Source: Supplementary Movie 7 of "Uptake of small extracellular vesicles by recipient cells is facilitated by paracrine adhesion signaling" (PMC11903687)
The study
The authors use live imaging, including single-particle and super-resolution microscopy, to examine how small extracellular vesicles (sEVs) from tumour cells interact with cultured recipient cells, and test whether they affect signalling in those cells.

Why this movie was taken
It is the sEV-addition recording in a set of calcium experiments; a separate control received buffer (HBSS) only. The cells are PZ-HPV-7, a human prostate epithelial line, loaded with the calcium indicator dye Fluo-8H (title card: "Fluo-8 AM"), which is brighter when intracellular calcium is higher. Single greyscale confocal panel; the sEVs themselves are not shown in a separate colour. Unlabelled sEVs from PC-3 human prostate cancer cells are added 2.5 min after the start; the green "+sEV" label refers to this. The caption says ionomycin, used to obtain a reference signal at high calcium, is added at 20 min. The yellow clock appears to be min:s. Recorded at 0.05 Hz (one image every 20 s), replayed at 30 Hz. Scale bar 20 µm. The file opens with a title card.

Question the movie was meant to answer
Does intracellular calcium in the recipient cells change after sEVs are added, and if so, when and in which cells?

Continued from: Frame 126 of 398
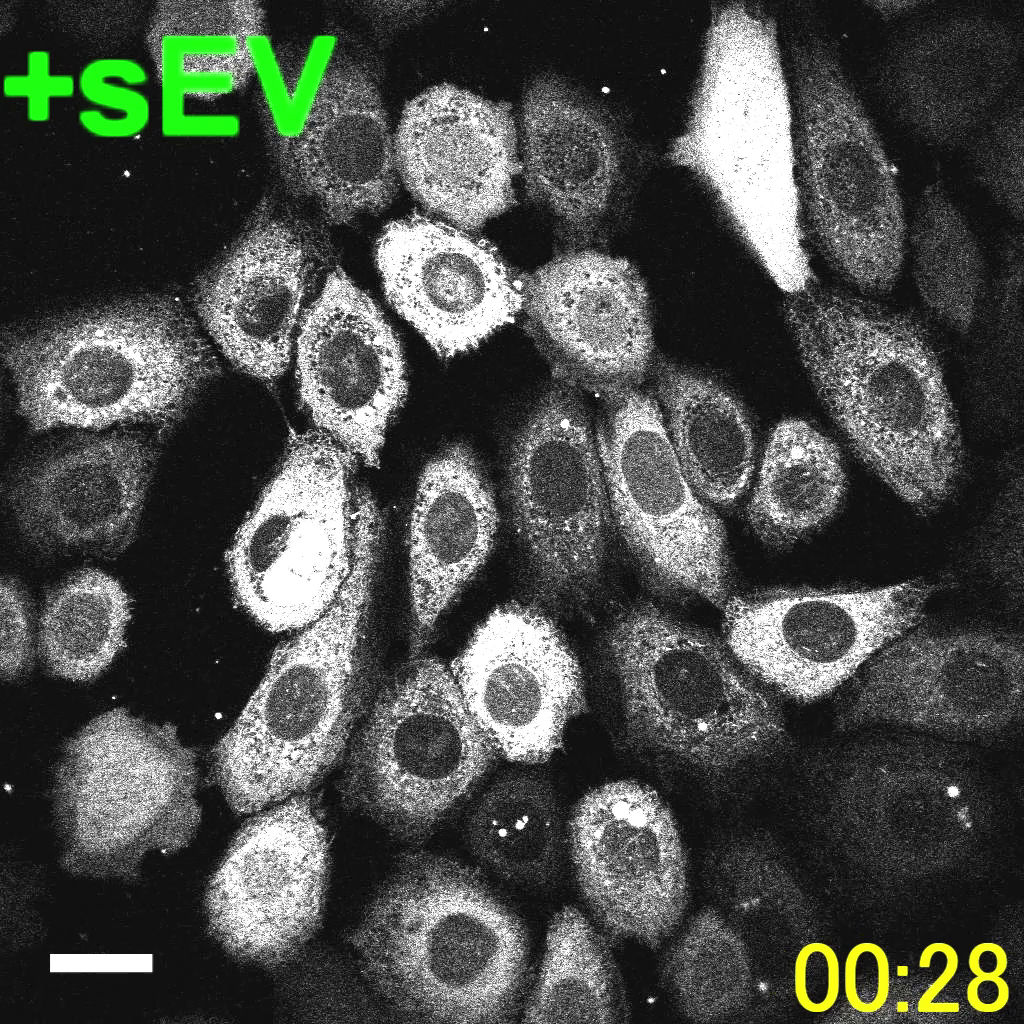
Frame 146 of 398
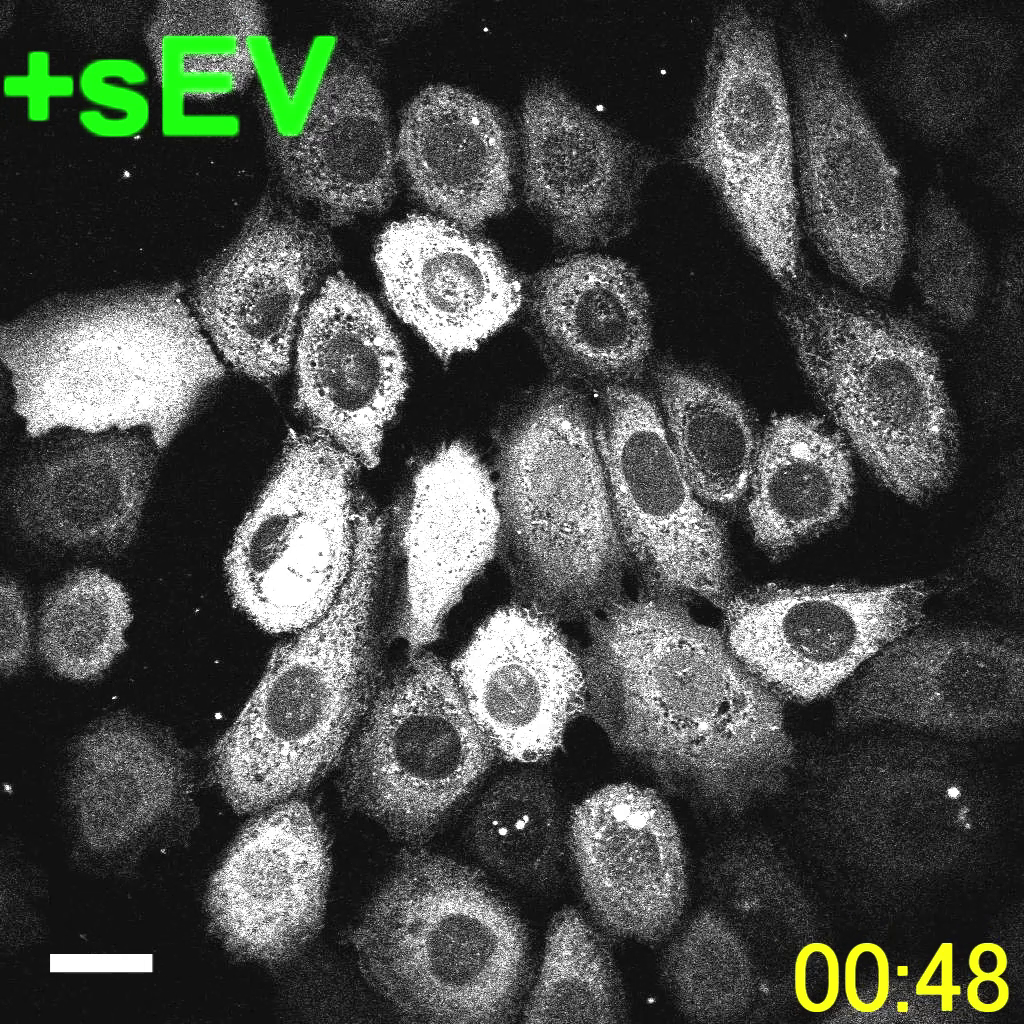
Recruitment in the PZ-HPV-7 sheet continues in small groups while each earlier rise is cleared. The saturated upper right cell, the top-row cell, the round cell below it and the flat lower-left cell all regain darker nuclei. A small oval cell then brightens and recovers within a single image, before four others rise together. The large left-margin cell and the central spindle-shaped cell saturate. Two flatter cells to the right of the spindle-shaped one brighten moderately, their nuclei filling with Fluo-8 signal. The upper of these had also risen in the first post-addition image, so it is a second early responder to refire.

This fits brief IP3-driven store release or channel influx, each quickly reversed by pumps. The central cluster could share diffusing ATP or gap-junction signals, but the left-margin cell is far from it, and the dim cell touching that one stays quiet. Contact is therefore neither required nor sufficient, although unequal receptors, vesicle encounters or refractoriness could hide local coupling. The clock implies about 10 s between images. However, the eight images before the first response fill the stated 2.5 min only at 20 s each, so the clock probably runs at half real time.

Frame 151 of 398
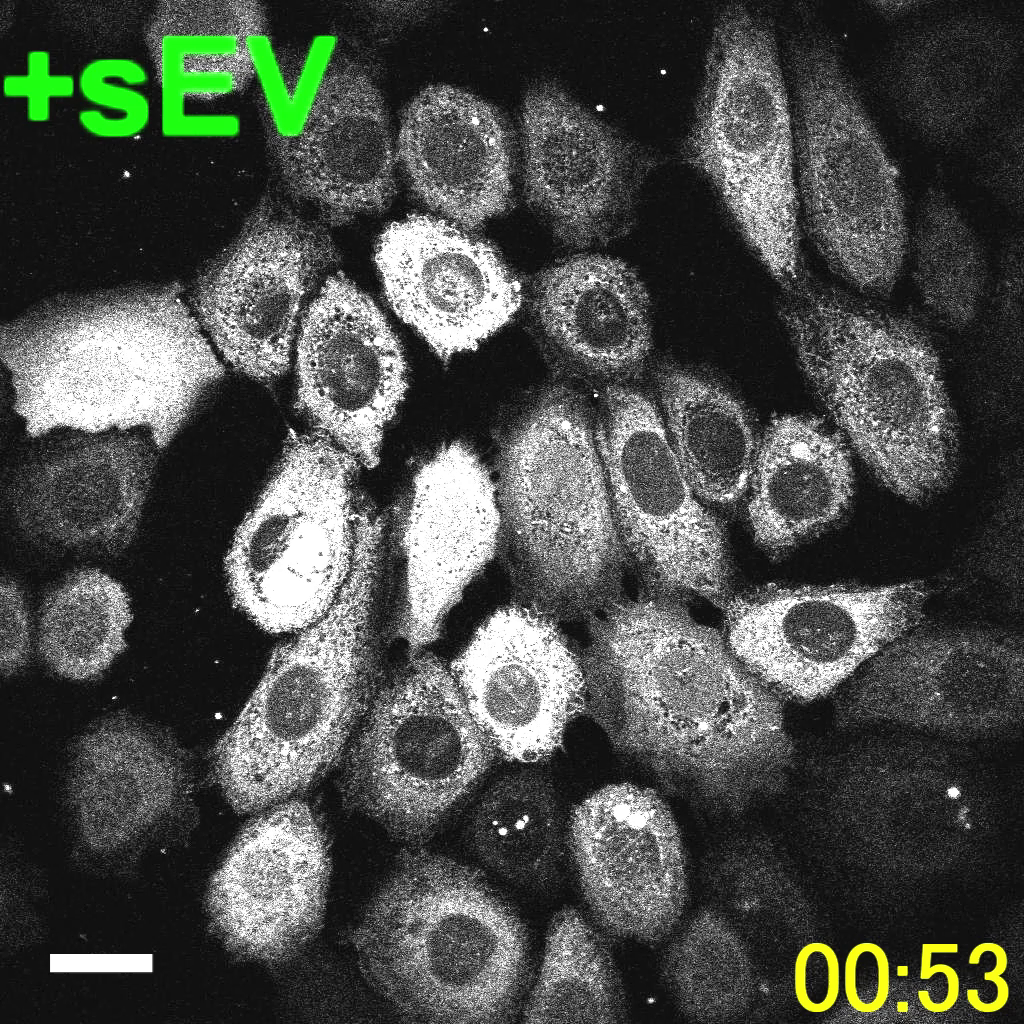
The PZ-HPV-7 cells show no new calcium event. The left-margin and central spindle-shaped cells stay near saturation, and the two flatter cells beside the spindle-shaped one keep the same moderate Fluo-8 signal. This is not evidence of a sustained calcium plateau: even the fine grain within the cells is unchanged while the clock advances from 48 to 53 s, so a single acquired image is almost certainly being held on screen.

The four cells' calcium could therefore still be rising, or already be falling as pumps return it to the ER and out of the cell. The quiet neighbours cannot yet be called unresponsive either. Only the next new image can show whether these rises clear as quickly as the earlier ones, and whether adjoining cells join in.

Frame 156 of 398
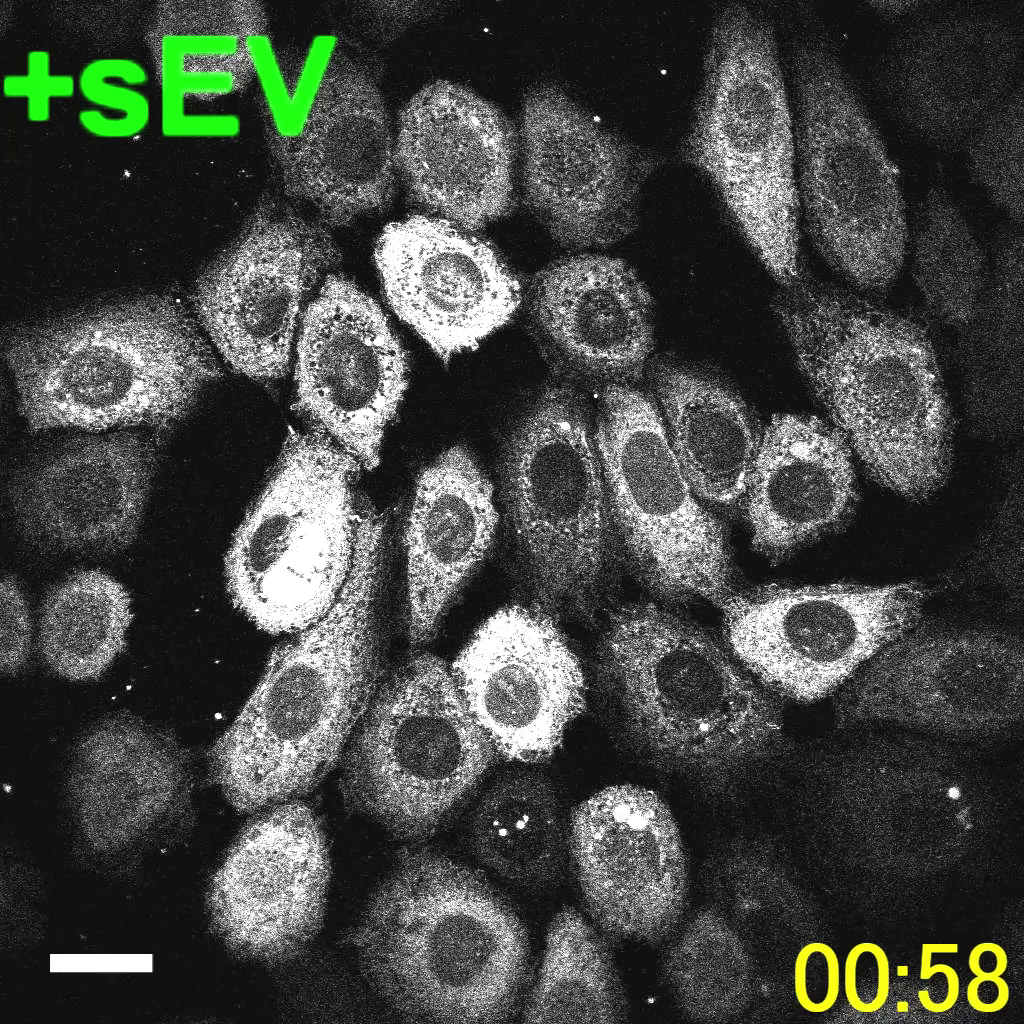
All four PZ-HPV-7 cells that rose together now clear their calcium, so these were brief transients rather than a plateau. The left-margin and central spindle-shaped cells drop from near saturation, and the two flatter cells regain dark nuclei. Each was elevated in only one acquired image, so rise and fall together took less than two sampling intervals. Release or entry must have stopped quickly while SERCA and plasma-membrane pumps probably removed the calcium. Other bright cells barely change, so focus or bleaching cannot explain the fall.

The bright clusters left around the left-margin cell's nucleus may be dye in organelles, previously masked by the cytosolic signal.

The dim cell touching that one still does not fire, which makes delayed spread across this contact less likely. No new strong responder appears, but the top-row cell that fired twice before shows a third, smaller rise, its nuclear signal up by nearly half. Repeats in one cell suggest slow oscillation, so a quiet image elsewhere cannot show that the sEV-associated response is ending.

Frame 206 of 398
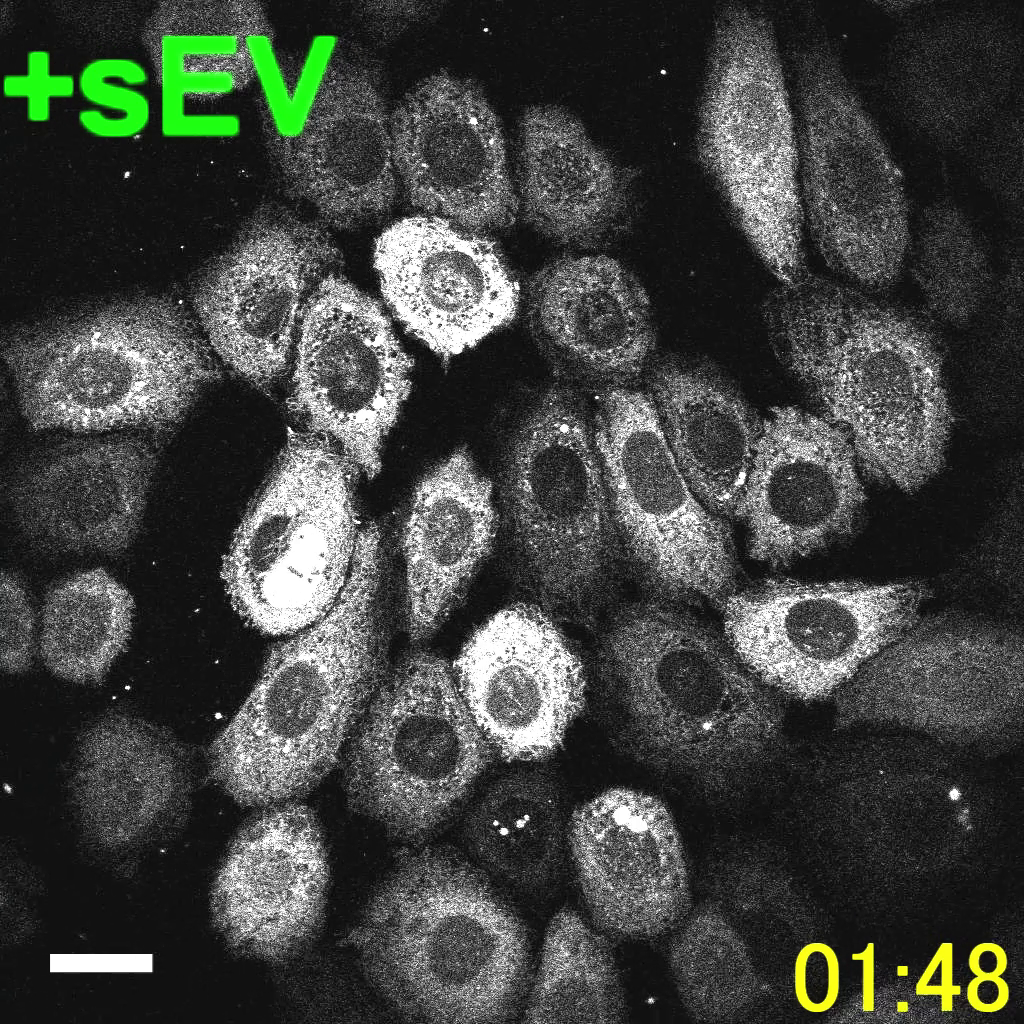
Individual PZ-HPV-7 cells keep firing brief calcium transients well after sEV addition, and several early responders fire again. The small round cell at the left margin saturates until its nucleus disappears, then recovers by the next image. In the same image the compact bright cell and the lower-edge cell fire second, weaker transients. The flat lower-left cell then fires a second time and the top-row cell a fourth. Its neighbour in the top row follows one image later. Now Fluo-8 signal hides the nucleus of a flat cell at the right edge, while the long upper right cell rises only slightly.

The top-row cell's rises have come two or three images apart and those of the flat cell beside the elongated mid-sheet cell about four, or roughly 40-60 and 80 s at the stated rate. Such cell-specific rhythms fit IP3-driven oscillations, though repeated influx could look similar, and fit a persisting stimulus better than one jolt at addition, without proving that sEVs provide it.

In the elongated lower-left cell, the arm beside the brightest cell brightens strongly in one image while its nucleus barely changes, then recovers. This is probably a local rise, or a wave caught partway. Firing has thinned but has not ended.

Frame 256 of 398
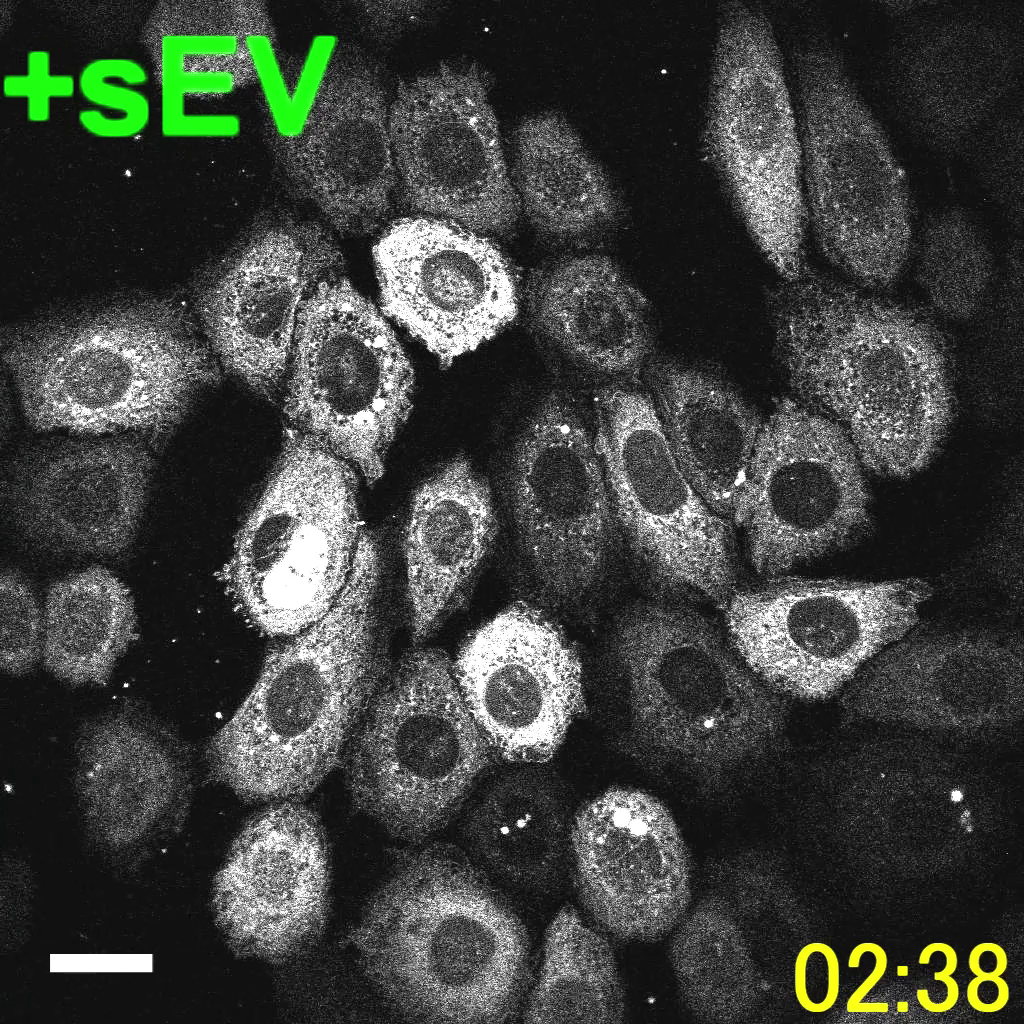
Calcium signalling has become sparse but continues in single PZ-HPV-7 cells. The elongated lower-left cell, which fired soon after sEV addition and then in its arm alone, fires again: Fluo-8 signal fills the cell body until the nucleus nearly blends in, and by the next new image the nucleus is dark again. This time the arm beside the brightest cell hardly changes, so successive rises occupy different parts of one cell. Local release sites or waves caught at different stages could both produce this. Its contacting neighbours, including the brightest cell, do not follow, so the transient stays within one cell.

The rhythmic cells fade. The top-row cell shows a fifth, weak rise three images after its fourth, and the flat cell beside the elongated mid-sheet one a weak rise four images after its last. Intervals that hold while amplitude falls suggest that the oscillator still runs but releases less calcium each time. The flat right-edge cell clears its rise, its nucleus reappearing.

Bright perinuclear clusters grow in the cell above the brightest one. Without a matching nuclear rise, they probably mark dye accumulating in organelles rather than cytosolic calcium.

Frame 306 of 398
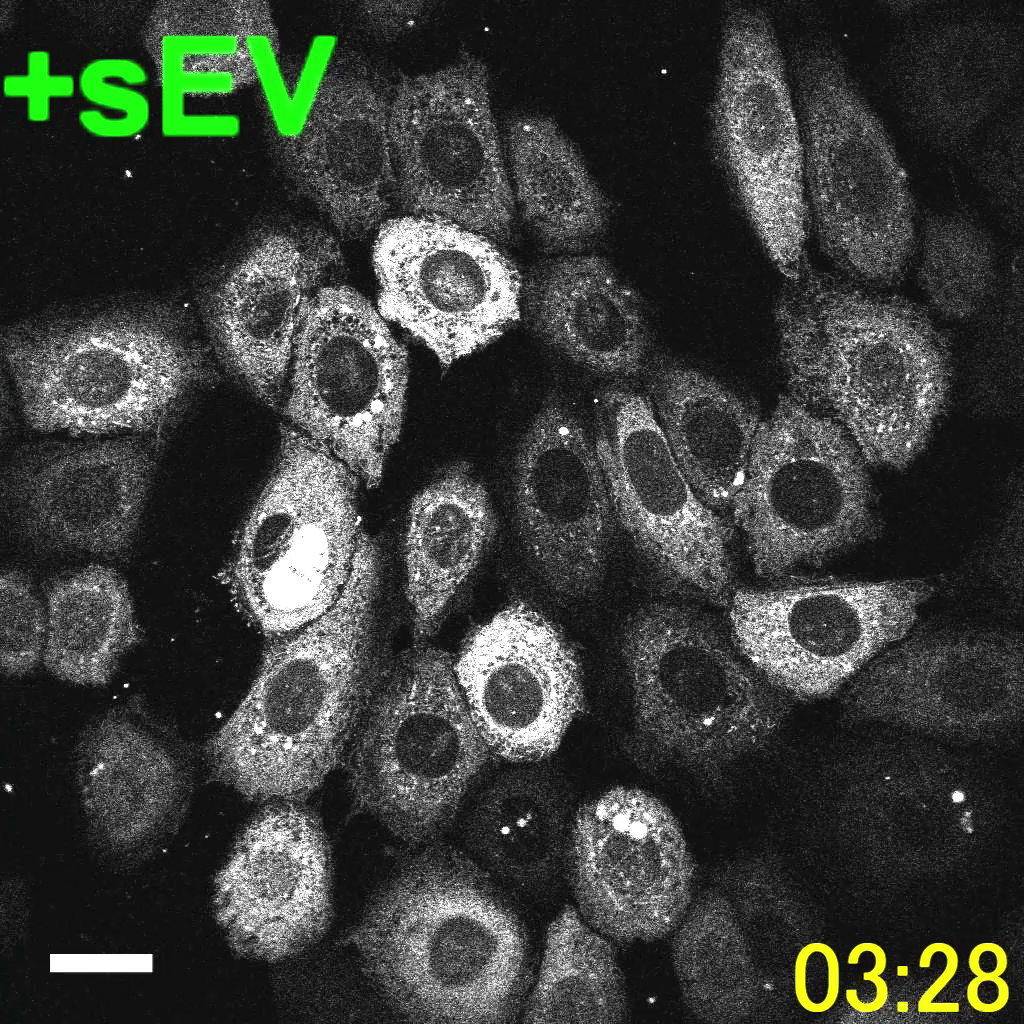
The PZ-HPV-7 sheet is now mostly quiet, with one clear calcium transient. In the upper right pair, where both cells had fired soon after sEV addition, the brighter cell fires again: Fluo-8 saturates its whole length and hides the nucleus in one acquired image, then the nucleus is visible again in the next. Its large amplitude argues that sparse firing does not come from emptied stores or lost dye response, at least in this cell. More likely, fewer cells now cross the threshold for IP3-driven release or channel opening, perhaps through receptor desensitisation or a fading stimulus. The two rhythmic cells seen earlier no longer show clear rises.

The adjoining partner does not follow, so this event is again confined to one cell. One transient in five images is no more than the baseline produced, so it cannot be credited to sEVs on its own.

Perinuclear spots become more distinct in several cells, including the oval cell near the lower edge. Their nuclei do not brighten, so this fits dye collecting in organelles, although a dimming cytosol and slight focal drift could contribute.

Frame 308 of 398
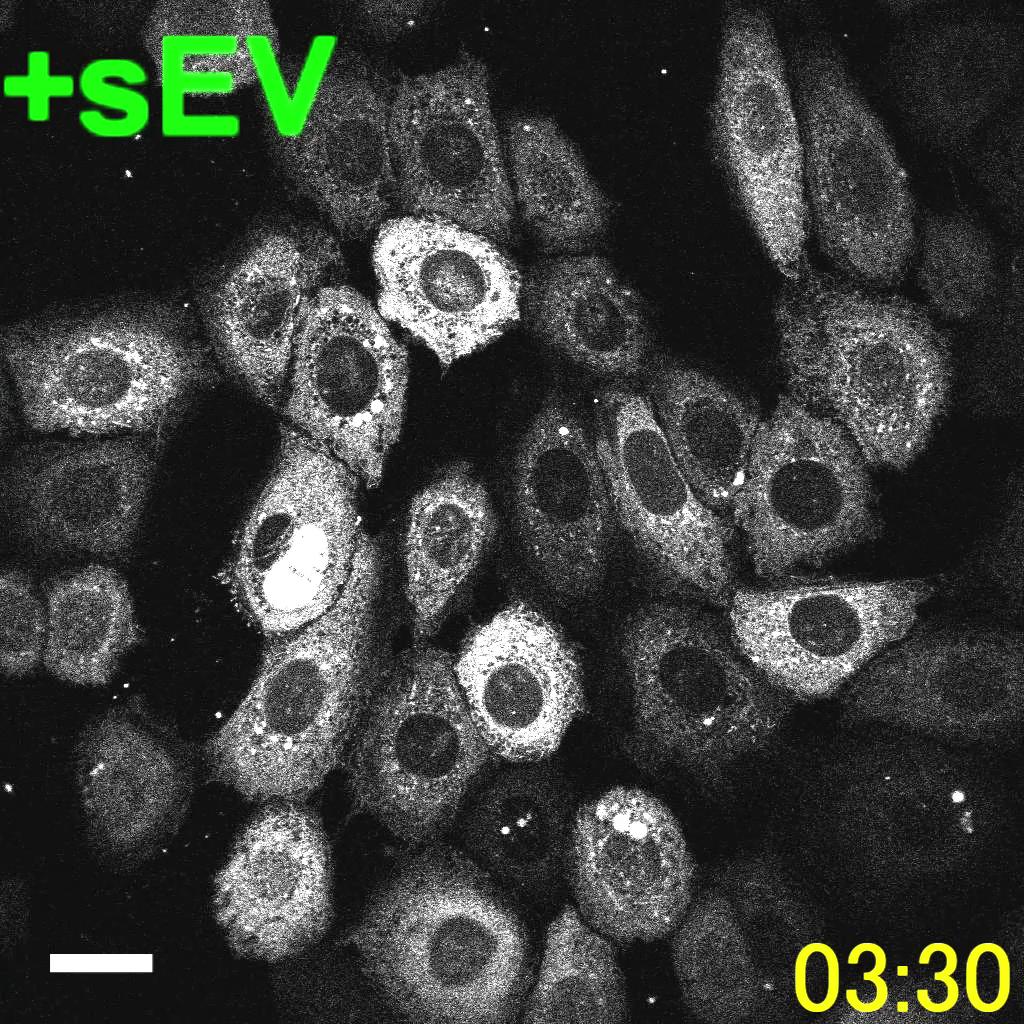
The PZ-HPV-7 cells show no new calcium rise or fall: Fluo-8 signal and nuclear contrast hold in every cell, including the brighter upper right cell that had just recovered from its transient. This is not independent evidence that calcium is stable or the response over. The clock advances only 2 s, less than one sampling interval, and the cells' fine texture is essentially unchanged, so the same acquired image is almost certainly still being held.

The bright perinuclear clusters in the oval cell near the lower edge likewise stay the same size and in the same place, which neither supports nor weakens their reading as dye in organelles. The next new image is needed to show whether any cell fires again.

